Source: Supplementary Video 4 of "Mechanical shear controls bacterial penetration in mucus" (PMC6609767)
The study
The authors film bacteria (Bacillus subtilis and Escherichia coli) swimming in cervical mucus collected from dairy heifers in estrus, squeezed between glass plates or laid down as thin films, and ask how this viscoelastic gel affects their motility.

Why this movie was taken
To see the flagella directly while a bacterium swims in a shallow meniscus of mucus, where the film can be thinner than the cell body. According to the methods, the flagella-imaging strain is B. subtilis DS1919 (run-and-tumble), with flagella stained with Alexa Fluor 488 C5-maleimide. Single fluorescence view shown in grey: brighter means more dye. Inverted microscope, 60x oil objective; the methods give 30 frames per second for flagella imaging, but the playback rate of this 51-frame file is not stated. No clock, scale bar or labels are visible in the frames checked. The file was matched to the video by its caption and file order.

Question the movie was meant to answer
How do the cell body and the flagella behave, in position and arrangement, while a bacterium moves in a shallow mucus film?

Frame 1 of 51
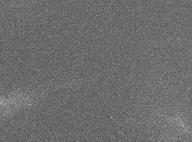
The swimmer here is Bacillus subtilis, a rod whose flagella arise all over its body. In other work, each helical filament is turned at its base by a rotary motor powered by ion flow across the membrane. During a run the filaments gather into a bundle that pushes from behind, and when motors reverse the bundle loosens and the cell tumbles and reorients. The dye is a maleimide, which bonds to cysteine thiols, so it presumably marks flagellin carrying an introduced cysteine; some dye usually sticks to the body too, which would let both parts be followed.

The surrounding estrous mucus is a hydrated mucin network that both flows and springs back. Where the film is thinner than the rod, the liquid surface must bulge over the cell, and surface tension probably presses it against the glass. The experiment asks whether the flagella can still bundle and push under that confinement, and where they sit relative to the body.

At this moment no bacterium is caught in focus: the mucus shows two weak, diffuse glows near opposite edges of the field. A thin, faint line runs on from the inner end of one of them, about as long as the visible glow itself; it could be a flagellar filament lying ahead of a cell, or a shed filament in the gel. The glows could be stained cells out of focus or dye held in mucus; one frame cannot say, nor show whether anything is swimming.

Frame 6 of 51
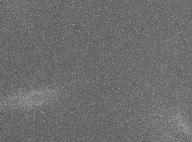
A bacterium is probably swimming into view: one of the two glows noted earlier advances inward from the edge, roughly along its own long axis, by about half its visible length, slowly at first and then faster. The glow at the opposite edge stays in place, which argues against the whole mucus film drifting and makes self-propulsion the better reading, though a local flow could still carry a cell. The stationary one may be a stuck cell or dye held in the gel.

No stop or turn is visible, as expected if the motors keep turning together and the filaments push as a bundle. The elongated signal probably combines rod and flagella lined up with the path. The thin line ahead of the glow weakens at once and shows again only as a short stub in frame 5, so if it is a filament of this cell, it is not held steadily in front. By the end a fainter stretch trails behind the brighter part, which could be a rear bundle, but defocus and noise hide individual filaments, so the flagellar arrangement remains unresolved.

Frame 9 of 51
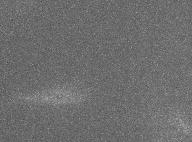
The bacterium keeps running forward through the mucus film, with no pause or reversal, at roughly twice its entry pace: its glow advances by about a third of its own length in three frames. The motors are probably now driving a well-formed bundle, or the cell has left a stiffer patch of gel. The glow near the opposite edge again stays put, which strengthens self-propulsion over a drift of the whole film.

The swimmer's long axis, slightly tilted before, now lies closer to its direction of travel. This could be gentle steering or the wobble that a counter-rotating body shows in other swimming bacteria, but so small a change in a blurred outline could also come from noise. It is not a tumble.

The signal now looks broad in front and narrows to a thin streak behind. That fits a rod trailed by a gathered bundle, a little better than the earlier view did, and a motor-driven push from the rear would explain the steady progress. The boundary between body and flagella is still not visible, so filaments beside or around the body cannot be excluded.

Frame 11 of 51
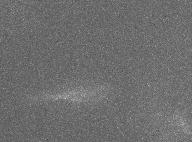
The bacterium is still running forward: over two frames its glow moves ahead by roughly a quarter of its visible length, with no stop or reversal, while the glow near the opposite edge keeps its place. Its motors are probably still turning together, since a loosening bundle would be expected to interrupt the advance.

The bright ridge within the swimmer slants to the path in the middle frame, then lies flatter again. This tilt could be a wobble of a cell turning against its flagella, but one swing in so noisy a signal cannot establish a rhythm.

The strongest dye signal now forms a narrow streak in the middle and rear, with a wider, fainter haze ahead. If the dye mainly marks flagellin, the streak could be the gathered bundle, and the haze the weakly stained body or filaments fanned around it. That makes the earlier reading of the broad front as simply the rod less secure; uneven focus along the cell could give the same pattern.

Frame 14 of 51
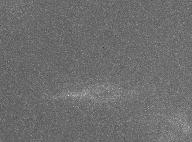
The bacterium is still on the same run, and its flagella may now be visible as two parts: a gathered bundle behind and looser filaments beside the body. Over three frames its dye signal advances by about a quarter of its visible length without stopping or turning, so the motors are probably still driving a working bundle.

The rear remains a narrow, bright streak. Ahead of it the signal forks in the first new frame, is a single slanting band in the next, and ends as two faint edges around a dimmer middle. Because B. subtilis grows flagella all over its surface, filaments could run back along both flanks of a weakly stained rod and converge behind it, giving this pattern. The front would then be body plus flanking flagella, not the rod alone as first suggested. A defocused rod could also look hollow, and the outline changes from frame to frame in heavy noise, so this remains tentative.

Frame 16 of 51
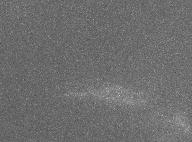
The bacterium keeps running, but its front now points a little to one side, toward the stationary glow, while its rear still follows the old path. Over two frames the dye signal advances by roughly a fifth of its visible length without a stop. A rod held at an angle to its trailing bundle would look like this, either because the body wobbles as it counter-rotates or because the cell is starting to steer. Since the rear streak stays in line, a tumble is unlikely so far.

The narrow rear streak persists through both frames, though fainter at the end, which supports a gathered bundle pushing from behind; the dimming could be a change in focus or noise. The front fills in, then becomes a broad, slanting band. The dim middle seen earlier therefore did not last, which weakens my suggestion of filaments along both flanks of a dark rod. Filaments spread around the body remain possible, but the body's outline is still unresolved.

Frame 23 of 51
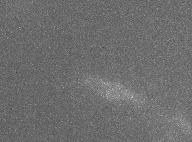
The run ends here: the bacterium stalls, its rear bundle comes apart, and it begins to back up. Forward progress is already slight by frame 18 and nil around frames 19 to 21. The narrow rear streak fades to a faint trace in frame 19 and is lost by frame 20, leaving a shorter, broader signal that then tilts more steeply from the old path. This turns the earlier sideways pointing, which I judged unlikely to be a tumble, into a possible early stage of one.

The total dye signal stays nearly constant while the streak disappears, and the middle of the cell brightens. That fits trailing filaments folding onto or around the body better than a streak lost to bleaching or defocus. By frame 23 both ends have moved back, away from the stationary object, and the end facing it has begun to narrow. Some motors may have reversed and separated the filaments. In *E. coli*, though, jammed cells also stall, let an unstable bundle roll to the other side of the body and back out without any motor switching (PMC7326100). Resistance from the gel or the stationary object ahead might have caused such a jam here.

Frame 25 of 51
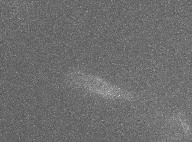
The bacterium is now clearly backing up: it moves away from the stationary object with its former rear leading, a little faster than when the reversal began. Over two frames both ends of its dye signal shift back by roughly a fifth of its length, close to the tilted axis it took up in the stall, and the rod does not visibly swing round.

In *E. coli* swarms, jammed cells that cannot turn back out when the filaments move to the other side of the body and bundle again there (PMC7326100). The pattern here fits such a change: the leading end is now broad and the trailing end narrower, with widths in a ratio of roughly two to one, so the earlier run's taper has flipped. A bundle is probably re-forming at the old front. The flip of filaments itself is not resolved, nor do the frames show which way any motor turns. Elastic recoil of the mucus could also push the cell back, but should soon fade; continued motion would favour the motors.

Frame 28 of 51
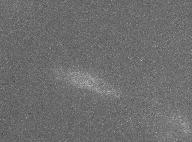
The bacterium keeps backing away from the stationary object, so its motors are probably driving the reversal. Over three frames both ends of its dye signal shift by about a fifth of its length, nearly along its own axis and without swinging round. It has now backed up by about half its length since the stall, a lot for elastic recoil of the mucus. The pace looks slightly slower than before, so some recoil early on is not excluded.

The flagella now probably trail from the former front. The end pointing back toward the stationary object stays narrower than the leading end through all three frames, mirroring the forward run, though it is wider than the thin streak seen then and its edge is less distinct in frame 27. The return bundle may therefore be looser, or less sharply in focus. The brightest signal now lies in the broad part, not the tail, so filaments may still overlap the body. Body and flagella remain unseparated, and how the filaments changed ends is not visible.

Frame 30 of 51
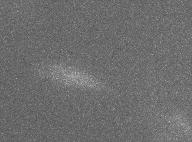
The bacterium is still backing away from the stationary object, and it has picked up speed, so its motors are almost certainly driving the reversal. In two frames both ends of its dye signal shift by about a fifth of its length, as much as it covered in the previous three, while the other glow keeps its place. Elastic recoil of the mucus should fade, not quicken, which makes it an unlikely cause now. The rod travels nearly along its own axis, which lies slightly flatter than before; it has not turned around.

The trailing end remains narrower and brighter than the leading end in both frames, although its very tip is faint. This continues to fit filaments gathered behind the body at the former front. The taper is still broader than the streak of the forward run, so many filaments may lie along the body while pushing, though a small shift in focus could also widen it.

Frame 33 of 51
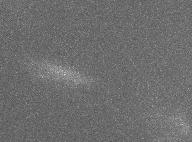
The bacterium is still backing away from the stationary object, but more slowly, so the quickening in my last note was a short fluctuation rather than the start of a sustained speed-up. Over three frames its dye signal shifts by a bit under a fifth of its length, nearly along its own axis and without swinging round. The motors are probably still driving it, since the retreat has gone on too long for elastic recoil. Uneven drag from the mucin network or the pinched liquid surface could vary the pace, as could a loosely gathered set of filaments.

The taper toward the former front holds in all three frames, with the trailing end about two thirds as wide as the leading end and brighter than it, while the strongest signal stays in the middle. This steadiness supports a trailing bundle, with other filaments probably overlapping the body. The faint, spread leading end could be body or splayed filaments.

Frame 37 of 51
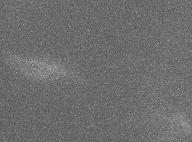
The bacterium is still backing away from the stationary object and picks up speed again. Over four frames its dye signal shifts by about a quarter of its length, rather more in the last two frames than in the first two. It still travels close to its own axis, which lies flatter by the end, without turning around. The motors are probably still driving it, with the pace varying as before.

The signal changes shape at both ends. The trailing taper, plain in frame 34, broadens a little over the next frames. By frame 37 the bright part ends bluntly and only a thin, faint tail projects beyond it toward the former front. The leading end is now drawn out into a faint, narrow tip, which could be the rod's end or filaments lying ahead of it. The blunt part may be the rod with filaments around it, and the faint tail a slender bundle, perhaps with fewer filaments than before. The stationary glow and the cell's total dye signal hold nearly steady, so bleaching does not explain the change; a small shift in focus or a roll of the cell still could.

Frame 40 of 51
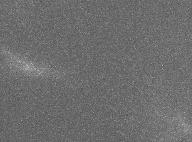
The bacterium is still backing away from the stationary object, now nearly out of view, with a faint tail trailing behind it. The brightest part of its dye signal retreats by roughly a quarter of the rod-plus-flagella length over three frames, without a stop, so the motors are probably still driving it. The leading tip has reached the edge of the field, so only the rear half of the motion can be judged from here.

The bright part is broad in frames 37 and 38, then tilts more steeply in frame 39 and narrows to a bright streak by frame 40. The faint tail toward the former front persists in every frame and by the end lies flatter than the bright part. Filaments may be drawing in along the body, with a loose bundle behind held at an angle to it. A body wobbling against its flagella, or the cell moving nearer focus, could also produce the narrower, tilted shape. The step from bright part to faint tail is the nearest this retreat comes to separating rod from bundle, but no boundary is resolved.

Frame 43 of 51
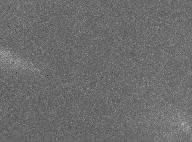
The bacterium is still backing out of view at about its earlier pace: the trailing edge of its bright dye signal withdraws steadily over all three frames, so the motors are probably still driving it. More of the leading end is now outside the field, which leaves only the trailing part to judge.

The part left in view comes to look like a broad front trailed by a gathered bundle. The strongest dye signal lies mid-streak in frame 40, closer to the rear end in frame 41, and by frame 43 at the edge of the field, leaving a narrow, fainter taper toward the former front. The loose haze seen behind the streak in frame 40 is still there in frame 41, is reduced in frame 42 and is gone by frame 43. Filaments held at an angle may have been drawn into line with the rod, or simply been lost in noise.

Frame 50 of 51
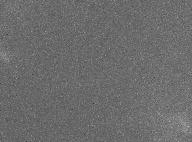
The bacterium continues its retreat and almost leaves the field, with its former rear still leading. The trailing end of its dye signal withdraws between frames 43 and 47, at least as fast as before and along much the same path, while the stationary glow keeps its place. The motors are therefore probably still driving the cell, with no sign of a second reversal.

In frames 44 and 45 a thin, faint taper still trails a brighter, wider part, which fits a bundle behind the body. By frame 47 that taper is lost. From there to frame 50 a short, weak patch remains at the edge; its brightness and its trailing limit hardly change, although at the earlier pace it would have left the field. The cell has probably slowed sharply or stopped with its trailing end in view, perhaps because mucus drag rises or its filaments loosen, as in the earlier stall. With the rest of the cell out of sight, a stop cannot be told from filaments spreading backward as it moves on.

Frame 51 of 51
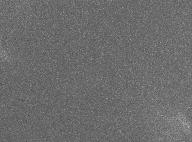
The bacterium does not visibly change over this last frame: only a short, weak patch of its dye signal remains at the edge of the field. The patch is perhaps slightly smaller, but the difference is within the noise, so the slow-down of the last few frames neither ends nor deepens measurably. The other glow keeps its place. It looks a little more streak-like, also within the noise, and nothing shows whether it is a stuck cell.

Taken together, the movie shows a run, a brief stall with a tilt, then a long retreat with the former rear leading and no U-turn of the rod. That sequence is best explained by filaments regrouping to push from the other end, probably favoured by the tight film. Whether motors reversed to start it is not shown; jammed *E. coli* can do the same without motor switching (PMC7326100). The narrow trailing streak during the run supports a rear bundle. During the retreat the narrower end lies on the other side for most of the way, but it is broader than that streak, and how the filaments changed ends was never resolved.

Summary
*B. subtilis* swims by turning helical flagella with motors at their bases; in other work, the filaments bundle behind the body during a run and loosen when motors reverse. Here one dye-labelled bacterium enters slowly, speeds up and runs forward through the mucus film (frames 1–16), most clearly with a narrow streak trailing a broader front around frames 9–18. It slows by frame 18, loses the streak by frame 20, and stalls and tilts around frames 19–21. By frame 23 it is already backing up, former rear leading, without turning around. It retreats at an uneven pace, about two thirds of the run's, until about frame 47. A weak patch then stays almost still at the edge of the field through frame 51. If the file keeps the 30 frames per second in the methods, all this takes about 1.7 seconds and the stall only about a tenth of a second. The second glow stays in place, so whole-film drift is unlikely. Filaments regrouping at the other end is the best explanation, but it is inferred, and motor reversal as its trigger is not shown.

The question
The movie answers much of this. The position of the cell is clear: it advances, stalls and tilts (frames 18–21), then backs out along its new axis with its ends unswapped (frames 22–47). Flagellar arrangement is suggested by the shape of the dye signal. In the first run, a narrow streak behind a broader front (frames 9–18) fits a rear bundle. As the streak vanishes (frames 18–21), the total dye signal holds and the middle of the cell brightens, which fits filaments gathering onto the body. From frame 23 the narrower end is the former front. It stays so through about frame 36, and a faint tail lies on that side up to frame 45, which fits a bundle at the opposite end. Body and filaments are never fully separated, and the passage of filaments between ends is not seen. Nor can film thickness be read from this view.

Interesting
1. The bacterium backs out at an angle of roughly 20 degrees to its entry path instead of retracing it. The retreat is therefore probably not guided by a channel it left in the mucin gel; the stall may reset its heading. I am fairly sure of the path, unsure of the cause. Tracking many reversals in mucus and in a non-elastic fluid of matched viscosity would test it.

2. The retreat looks less tightly bundled than the run: its trailing end is about one and a half times as wide as the run's streak, and the retreat is slower. Filaments may push while partly spread along the body. Confidence is moderate for the width, low for the cause, because focus could differ. Brighter flagella, a separate membrane dye and faster imaging would test it.

3. The reversal may not need motor switching. In *E. coli*, jammed cells lacking the switching signal back out when their bundle rolls to the other side of the body (PMC7326100), and this cell stalls as it nears a stationary object. Confidence is low, since one event cannot separate jamming from a switch. Filming a smooth-swimming *B. subtilis* mutant in the same film would test it.

